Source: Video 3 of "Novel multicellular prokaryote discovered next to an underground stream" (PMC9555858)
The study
The authors isolated a bacterium, Jeongeupia sacculi sp. nov. strain HS-3, from water dripping on a limestone cave wall just above an underground river. They grow it on agar and follow how its colonies develop, using light, fluorescence and electron microscopy.

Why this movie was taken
The cave wall is submerged from time to time when rainfall raises the river, so the authors tested how a colony responds to water. A mature HS-3 colony, grown for 5 days on an agar plate (R2A medium), is viewed directly in the Petri dish under a light microscope (×10 or ×40 objective), first in air and then submerged in water. It is a single view. No fluorescent marker is stated for this movie, and the orange-brown tones are not described as reporting anything. On-screen text marks a time of 25 min near the end; the frame interval is not given. No scale bar is visible in the frames supplied.

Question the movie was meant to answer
Does a mature colony change when it is covered with water, and if so where, how and how quickly?

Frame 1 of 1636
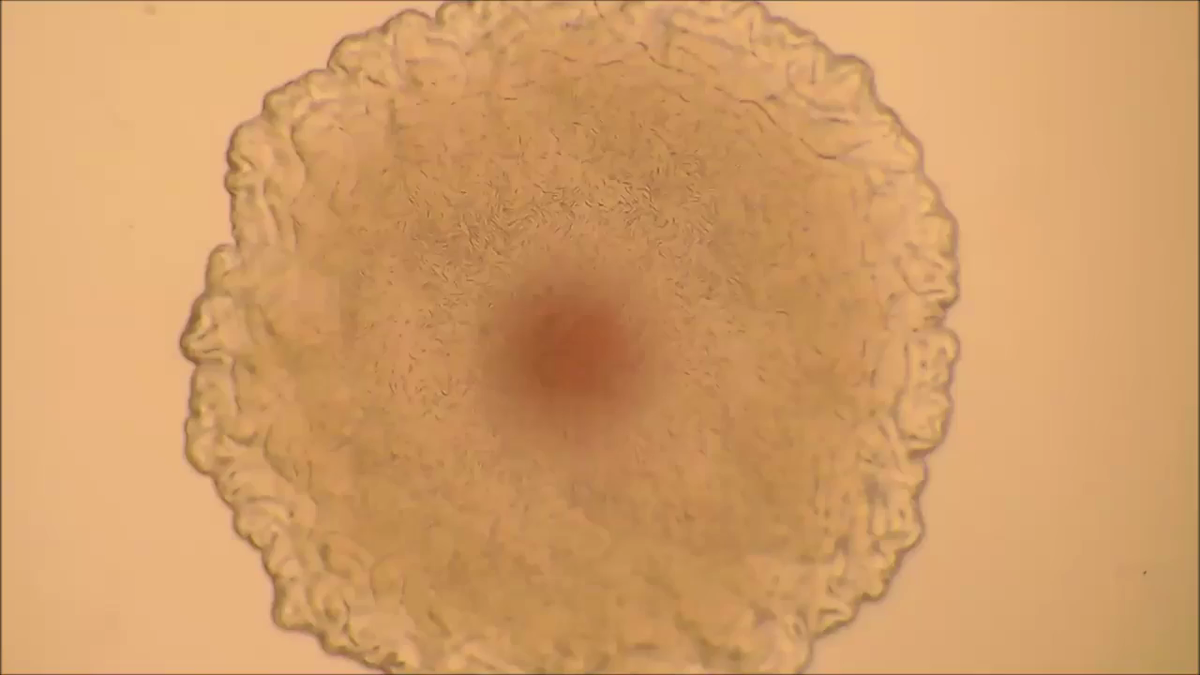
The system is one mature HS-3 colony, a dense community descended from dividing bacterial cells that is fed through the agar beneath it and exposed to air above. Position shapes cell life in such a colony: in bacterial colonies generally, rim cells have the best access to fresh nutrients, while crowding and starvation increase inward. In HS-3, other work describes filamentous cells that align into ordered layers and bend into folds, with short coccobacillus-like cells proliferating inside at maturity. The experiment asks whether flooding, which the cave wall undergoes naturally, changes this structure or releases cells.

At this point the colony is intact and probably still in air, since the sequence starts there. Its margin is buckled into tight, looping folds, consistent with sheets of aligned cells that kept elongating under confinement. Inside the rim lies a smoother expanse with fine, short streaks, which may be filaments or small bundles but cannot be resolved as individual cells. The centre is darker with a diffuse border, probably because cells are piled deeper there and pass less light; the light bending through a dome could add to this. The agar outside the rim is clear, with no sign of cells leaving the colony.

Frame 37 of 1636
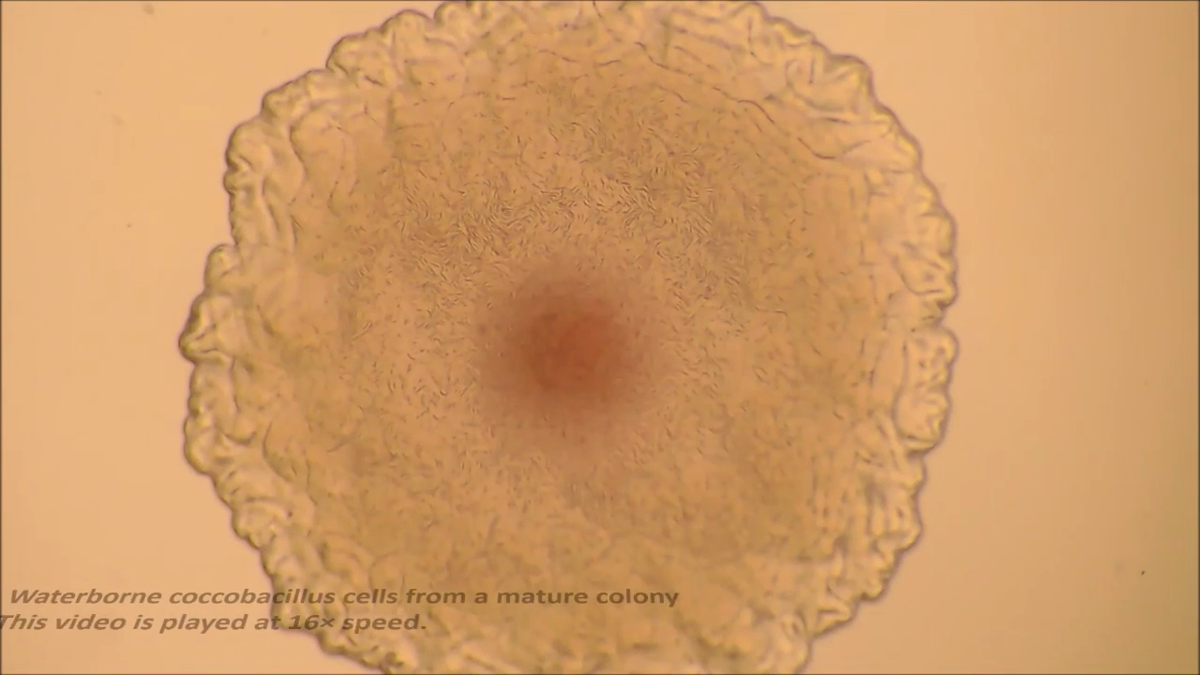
The colony holds its structure over this interval: each fold of the rim keeps its shape and position, the dark core does not spread, and no cells appear on the agar outside. The fine streaks around the core look crisper, but they emerge without any matching movement of the folds, so this is more likely a gain in image sharpness than filaments rearranging.

The stillness fits a packed community whose cells are held by their neighbours and probably by extracellular material. The caption gives playback at 16× speed, so this stretch probably covers well under a minute, too short for growth or division to reshape the colony. It therefore serves as a baseline: a fast change after flooding would more plausibly reflect swelling, loosening or cell escape than growth. The caption also names coccobacillus cells as the waterborne form, but none can be seen leaving yet.

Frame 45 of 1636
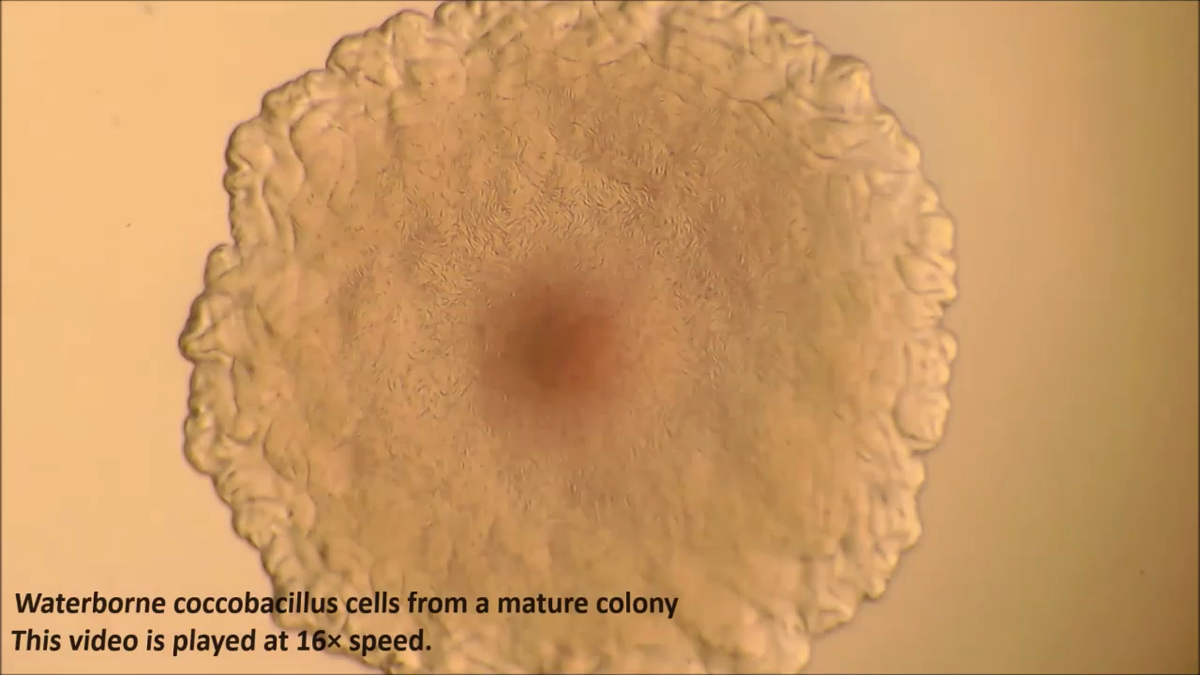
The colony still holds together and shows no clear response. Every lobe of the folded rim keeps its outline and position, the core does not widen, and no cells appear on the surrounding agar. What changes is the light. Bare agar on one side darkens along with the colony, so the shading cannot come from cells or pigment. Something, probably a tilting water surface or an object brought in to add water, is altering the light path, though no water edge is visible to confirm that flooding has begun.

The slanted light does reveal relief: the folds look like raised ridges, and the core's darkest part shifts to one side while its outline stays put. That fits a thick, domed centre better than a flat pigmented patch. The long, fine creases inside the rim fade as the shading arrives, so this is more likely lost contrast than sheets of cells relaxing.

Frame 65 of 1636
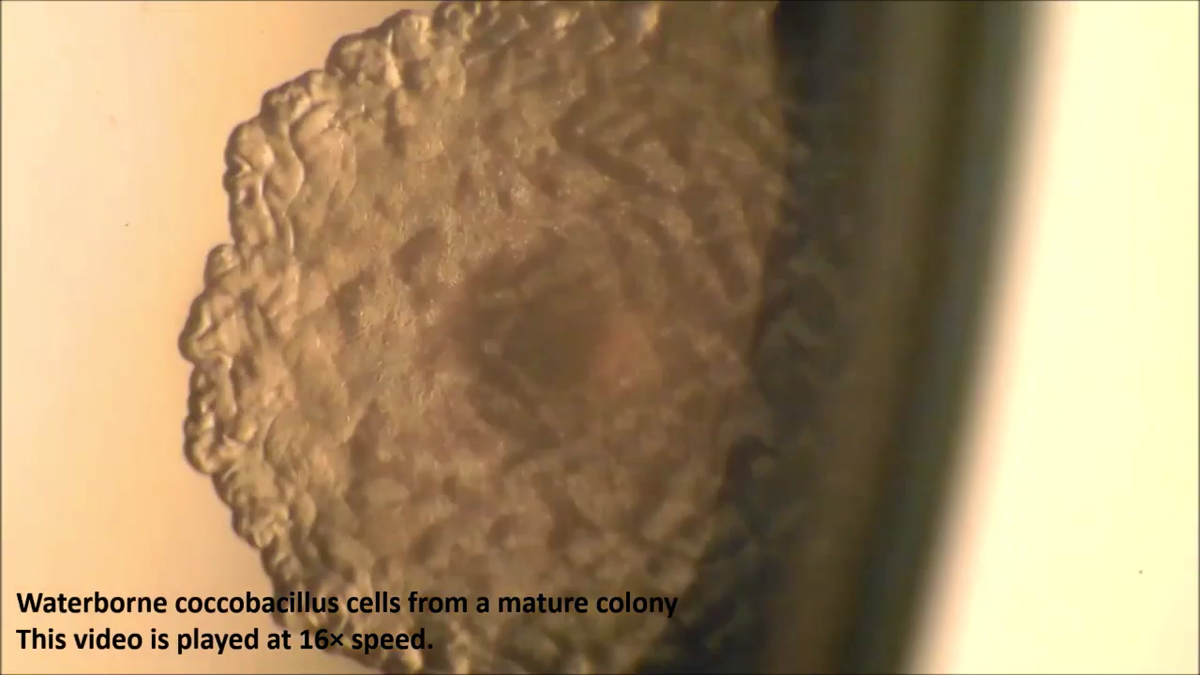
Water has probably just reached the colony, ending its life as an air-exposed mat. For most of this interval the community stays still; then, between one moment and the next, a broad, curved dark band with a bright zone behind it lies across one flank. A meniscus climbing onto the colony would bend light this way, which supports the earlier guess that an approaching water surface caused the shading. Which parts are already wet is not certain.

The cell mass shows no clear response yet. On the uncovered side, the rim folds keep their outlines and no cells spread onto the agar. The interior suddenly looks coarsely rugged and the core dull and mottled, but this arrives with the band, too abruptly for growth, so it is more likely steeply slanted light exposing existing relief than sheets buckling anew. The flank under the band is too dark to judge. Wetting could now begin to hydrate the matrix and loosen cells, but neither is visible.

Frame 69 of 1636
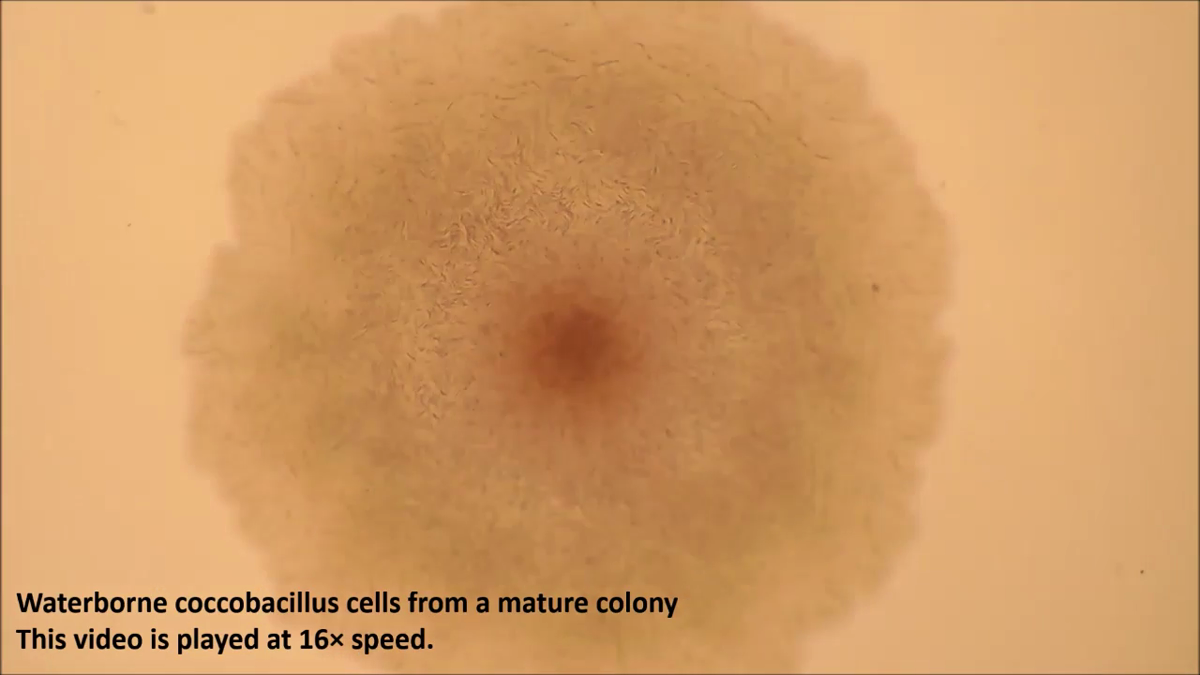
The colony is now under water: the curved front crosses it, clears the opposite margin and leaves the field, probably within a few seconds of real time. This confirms the dark band as an advancing meniscus. The community survives the flooding as one coherent mass. The margin keeps its outline, including its notch, and no cells are seen streaming onto the agar.

The rim's rugged folds almost vanish as water replaces air. They probably have not flattened: hydrated cells and matrix bend light much less against water than against air, so the relief loses contrast. Faint fold lines persist at the edge, supporting this.

The core stays dark without that surface refraction, so it must hold more absorbing or scattering material, from deeper cell layers, pigment or both; my earlier case against pigment was too strong. The short streaks ringing the core, probably filaments or bundles, look sharper after the front passes, but focus could explain this, so it does not yet show loosening.

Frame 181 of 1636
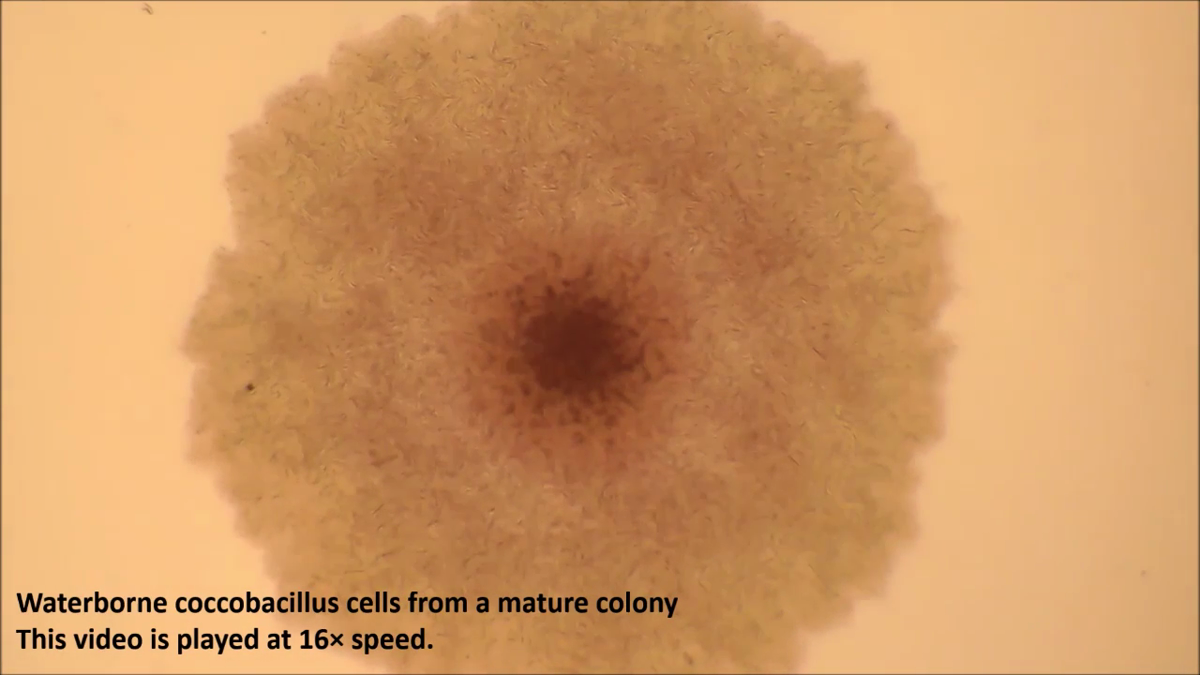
The submerged colony remains a single mass, but it loses transparency everywhere and most strongly at its centre, quickly at first and then more slowly. The core deepens from a diffuse patch to a dense, dark body: its light falls from about half that of the surrounding layer to a third, and its width at half contrast grows by roughly a quarter. The surrounding layer also dims, from about 74% to 62% of the light passed by bare agar. No cells spread onto the agar, and the lobed margin keeps its outline.

Focus alone does not explain this. Sharpness first falls and then recovers, blurring the streaks around the core and bringing out others farther out, whereas the darkening runs one way throughout. Water soaking into the matrix and separating packed cells, so that they scatter more light, would fit a change that affects the whole colony and is greatest where the pile is deepest.

Small clumps emerge around the core and then hold their places, so the core does not seem to be stretching sideways; swelling upward or loosening in place is more likely. The clumps may be internal aggregates, possibly coccobacilli, but individual cells are unresolved. Growth is unlikely over so brief an interval.

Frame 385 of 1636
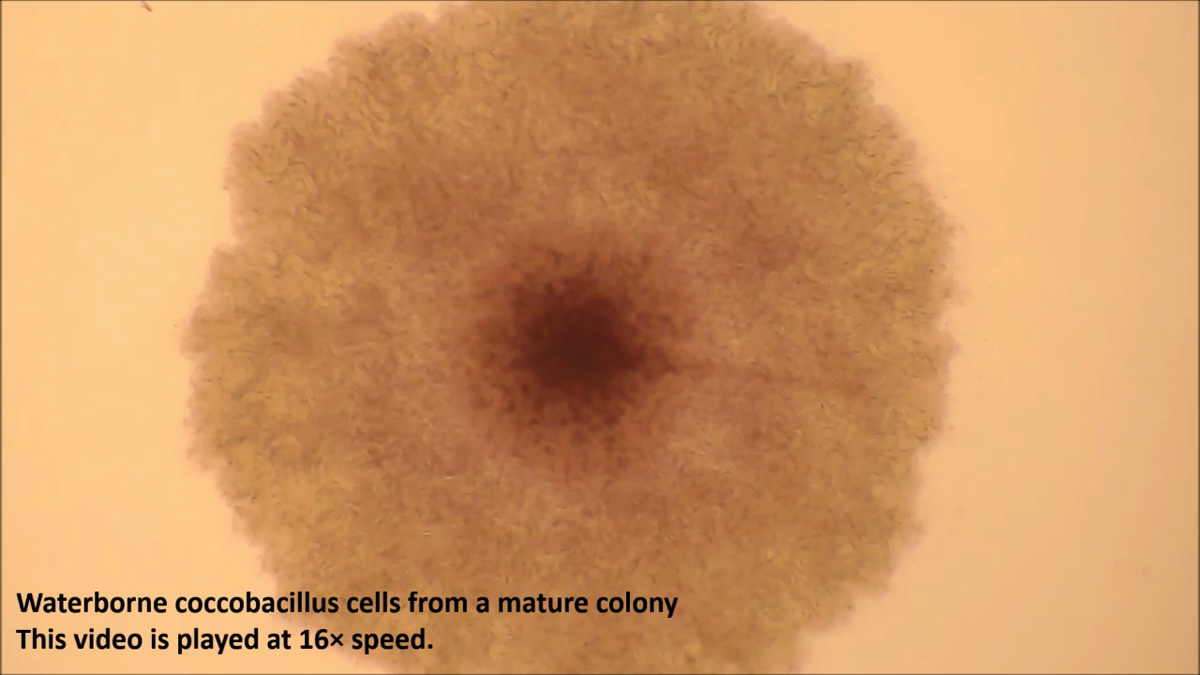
The colony has probably begun releasing material from its centre into the overlying water. Before that, the core keeps changing: it widens by about a sixth over this interval, steadily and regardless of focus, while the clumps and streaks around it keep their positions. Darkness therefore spreads over a bed that is not itself stretching outward, as if packed cells were loosening or piling up within it.

The core then puts out a short, dark point on one flank, first clear at about frame 352. At usual playback rates this is some two and a half to three minutes after flooding. A thin, nearly straight strand runs from that point across the colony, fading before it reaches the margin. It appears far too fast for growth, and the lobed rim stays in place, so the whole sheet is not tearing apart.

The strand is probably a stream of coccobacilli escaping through a local opening and drawn out by a gentle current. Its single direction suggests transport by water rather than cells swimming or diffusing outward on their own. Water uptake could loosen the packed interior and supply a push, but neither pressure nor upward swelling is visible here. Individual cells remain unresolved, so leaking pigment or matrix, or a newly opened crease, cannot yet be excluded.

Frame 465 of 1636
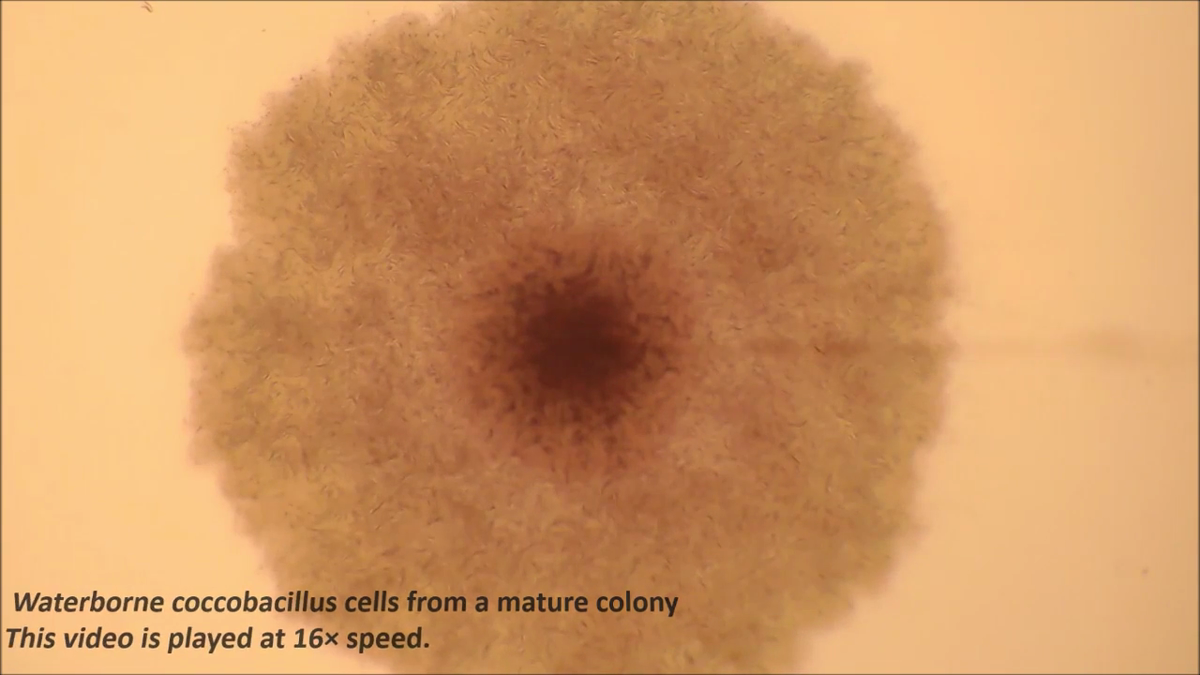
The colony's core is discharging material into the water. The strand lengthens from the core's flank, crosses the lobed margin and runs over bare agar out of the field, probably within tens of seconds. This rules out the newly opened crease I left possible, because a crease would end where the colony ends. When the strand looks sharpest, the colony surface beneath it blurs, which suggests the material is suspended above the cell layer.

The stream then swings slightly, widens and fades. Its link to the core thins to a barely detectable trace while a diffuse tail remains downstream. Release has probably weakened, although the focal plane has returned to the colony surface and would itself make a suspended stream fainter.

The narrow, one-way path still favours a weak current over swimming. Coccobacilli fit the caption, though pigment or matrix could be carried along too. The rim and core stay in place, so release is local rather than a general breakup.

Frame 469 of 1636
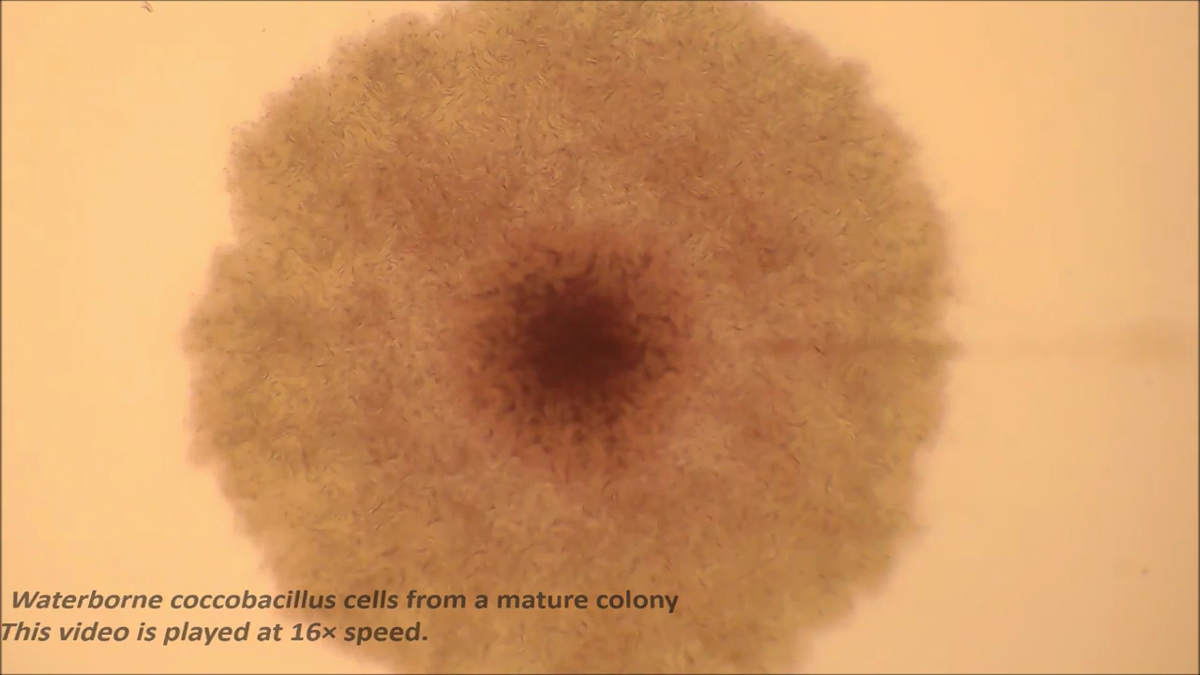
The colony itself does not change over this very brief interval, probably only a couple of seconds of real time. The core, its fringe of clumps and every lobe of the margin hold their places, and no cells spread from the flank away from the stream, so discharge remains local.

The released material still lies in a faint line over one flank, and its denser patch beyond the margin moves clearly farther from the colony. At its pace over these and the preceding moments, it would cover a distance equal to the colony's radius in some 15 to 20 seconds. A pulse of suspended cells, probably coccobacilli, carried by a weak current would move this way. Only a very faint trace still links the line to the core, so supply has probably dwindled rather than stopped, though a thin stream out of focus could look the same.

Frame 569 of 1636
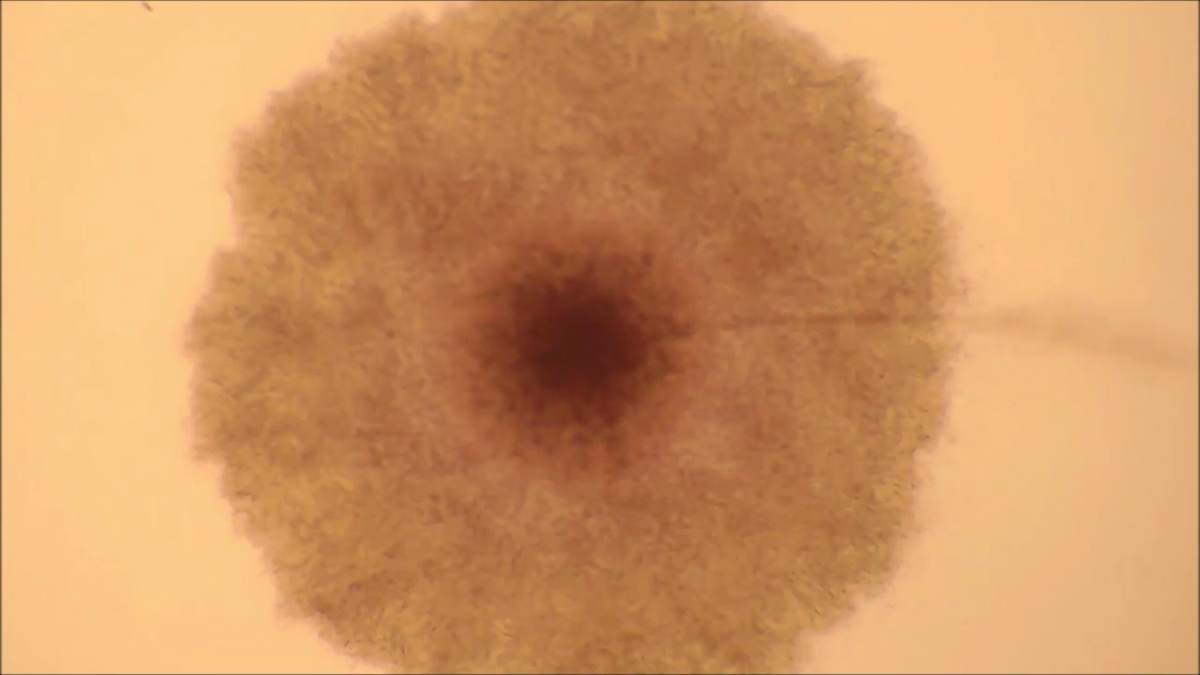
The core is again feeding material into the water, and the supply looks uneven. A dense strand emerges from the same flank, and a darker head appears partway across the colony, with only a faint trace ahead of it. A dense patch next lies at the margin, as expected if one pulse is being carried outward. The stream then becomes more continuous and runs beyond the colony, where it widens and curves.

The focal plane has moved above the colony, blurring its streaks, so part of the earlier apparent pause was probably the stream being out of focus. Focus alone would not easily explain an advancing head, so intermittent release remains likely. Coccobacilli may be leaving in loosely cohesive batches as the hydrated interior yields, though cells are unresolved.

The repeated use of one outlet suggests a local weak point, while the bending downstream fits a shifting weak current. The opposite margin keeps its outline and sheds nothing visible, so the surrounding layer still holds.

